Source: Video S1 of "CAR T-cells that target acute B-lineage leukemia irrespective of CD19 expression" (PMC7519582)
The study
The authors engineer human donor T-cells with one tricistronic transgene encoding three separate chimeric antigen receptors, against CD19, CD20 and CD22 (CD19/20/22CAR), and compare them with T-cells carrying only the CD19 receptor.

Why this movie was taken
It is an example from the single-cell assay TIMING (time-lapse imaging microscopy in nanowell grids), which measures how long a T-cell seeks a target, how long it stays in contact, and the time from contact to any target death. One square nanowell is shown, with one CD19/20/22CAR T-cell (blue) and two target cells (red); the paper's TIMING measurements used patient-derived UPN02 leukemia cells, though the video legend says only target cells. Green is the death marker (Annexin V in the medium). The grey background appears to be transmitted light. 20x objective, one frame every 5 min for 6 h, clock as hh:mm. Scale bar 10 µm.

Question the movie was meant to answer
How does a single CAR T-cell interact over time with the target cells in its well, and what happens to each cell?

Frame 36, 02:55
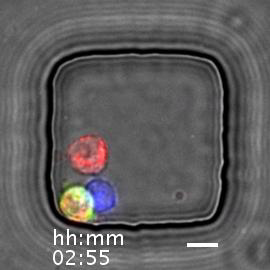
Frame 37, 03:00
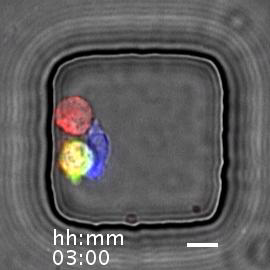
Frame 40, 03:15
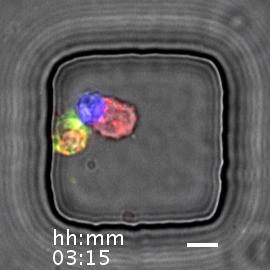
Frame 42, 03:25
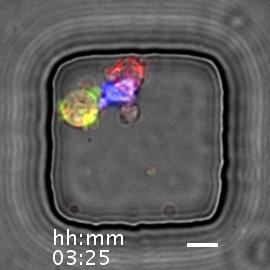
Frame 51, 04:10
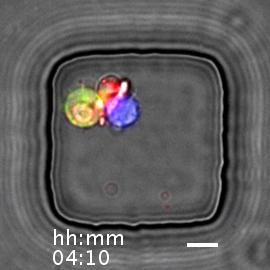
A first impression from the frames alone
One T-cell produces two differently paced deaths: quick re-swelling in the first victim, prolonged dense fragmentation in the second. Seen: the first target collapses by 02:25, re-swells with Annexin V by 02:40–02:50, and then persists as a rounded, rimmed ghost around a core. The second collapses by 03:25, stays compact, dye-dense and refractile beyond 04:15, breaks into pieces, and forms a large Annexin V-positive blister only after about 05:05. Known: granzyme-driven apoptosis can pass into secondary necrosis, and a large perforin dose favours early membrane failure. Inference: the second hit may have delivered less perforin, the targets may differ in membrane repair or executioner pathways, or T-cell pulling may have changed the second corpse.

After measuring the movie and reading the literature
One killer cell, two very different leukemia-cell deaths
In the single well filmed, one CAR T-cell made two leukemia cells collapse after similar contact (15 and 20–25 minutes), but the first took up the death stain about 15 minutes later and swelled back to full size, while the second stayed shrunken and largely unstained for over an hour.

What cannot be tested comes first: there is one well, one T-cell and one pair of victims, no second movie, and no reporter of membrane permeability, caspases or granule release. The contrast is seen; its cause is not.

The T-cell gripped the first leukemia cell at 02:10 and it collapsed at 02:25; it gripped the second at 03:00–03:05 and that one collapsed at 03:25. With five-minute frames these delays, 15 and 20–25 minutes, differ little. Before attack the cells were alike, the first 10–15% larger.

Then they diverged. The first corpse showed Annexin V 10–15 minutes after collapse. Its inscribed radius rose from about 15 px to 20 by 03:20 and about 22 later, matching its intact size of 20.5–22, and it stayed a rimmed ghost around a core. The second shrank to 10–14 px, the figure depending on how the junction between the corpses is masked, and stayed compact, dye-bright and refractile from 03:40 to 04:30. Sustained Annexin began at 04:40–04:45, and it never regained its starting size.

Some results weaken this. At 03:40–03:55 there was a faint, passing green signal on parts of the second corpse near the first, and 8–32% of its pixels were saturated for the next hour. At 04:00–04:35 the readable pixels were nearly free of green while the first corpse was strongly green. So a long delay to sustained staining holds; complete absence does not. The smallest sizes differ moderately; duration and recovery differ greatly.

The simplest reading is that both cells died by apoptosis and moved towards secondary necrosis at different speeds. This is inference. In another B-ALL line, many CTL-killed cells show apoptosis followed by sudden volume increase. The T-cell also pushed through and dragged the second corpse, so part of its fragmented look is mechanical. A weaker second hit is possible but has little support: collapse was nearly as quick, and the paper's pooled trivalent CAR T-cells kill later targets sooner, not later.

The paper prints frames of this well in Fig. 3G and marks both deaths, 35 and 100 minutes after conjugation. The unequal timing is displayed; the corpse behaviour is not described in the text, Methods or supplementary legends read. Fig. S3 shows another assay.

Verdict: a real contrast in 1 of 1 pair, an added example of known variability in how killed cells disintegrate.

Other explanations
1. Smaller or different second hit (less perforin, spent granules, death receptors). FOR: repeated stimulation lowers perforin secretion in NK cells (abstract); NK switch to death receptors in serial killing (secondary citation only); the second collapse was 5–10 min slower. AGAINST: that lag is one or two frames, while FasL killing by NK cells is reported slow; γδ T serial killers do not switch; the paper's trivalent CAR T death times fall from about 120 to 95 to 60 min over targets 1–3 (read from Fig. 3J), opposite to this well. Collapse speed does not measure perforin dose, so it is not excluded. About 15%.
2. T-cell handling alone compacted and split the second corpse. FOR: T-cell in contact throughout, dragging pieces at f53–57. AGAINST: already compact by f45, before the obvious dragging; does not readily explain the Annexin delay. About 10% as sole cause.
3. Different death programme in victim 1 (primary lysis, pyroptosis, necroptosis). FOR: CAR T killing of B cells can mix apoptosis and necroptosis. AGAINST: victim 1 shrank and blebbed before swelling. About 8%.
4. Imaging artefact (Annexin masked by saturated pixels, hidden by the T-cell, display scale). FOR: 8–32% saturated pixels in f43–56; weak green in f45–48. AGAINST: remaining victim-2 pixels read 0.2–1.8 in f49–56 while the first corpse reads 47–77 in the same frames, and the size contrast is visible in transmitted light. About 7%.

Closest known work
NEAREST: PMC9043813 (opened): CTL-killed NALM6 B-ALL cells tracked singly; apoptosis, then secondary necrosis with volume increase in many targets; blocking perforin release nearly removed necrosis. Same: sequence and variability. Differs: caspase reporter; no first-v-second victim corpse comparison in passages read. LEFT AS NEW: only this one pair, two victims of the same CAR T-cell with similar collapse times but unequal late fate.
PMC10533871 (opened): serial γδ T killers, death scored fast, intermediate or slow along the kill sequence; no switch late; perforin limits. Differs: effector, adherent targets, not corpse swelling.
PMC5216932 (opened): NK granule killing rapid, FasL slow.
PMC13558721 (opened): CAR T/blinatumomab killing of B cells is mixed apoptosis and necroptosis.
PMC10563152 (opened): Annexin V in nanowells inconsistent and late.
PMC6122987 (abstract only): repeated NK stimulation lowers perforin secretion.

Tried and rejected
Whole-field red and green areas cannot separate the corpses. First segmentation misplaced the victim-1 circle in f53–55 and merged neighbours in f42; replaced with hand-checked centres. Junction margin and threshold tested: victim-2 compact radius moves between 10 and 14 px, so my first figure of 10–11 was too precise; victim-1 recovery holds at all thresholds. Saturation tested: delay holds in readable pixels apart from the weak f45–48 signal. Target size mismatch: 10–15%, too little alone. Second hit markedly slower to act: rejected, one or two frames' difference. Later victims generally dying slower with these CAR T-cells: contradicted by Fig. 3J, with the caution that later targets have less observation time, which trims long values.

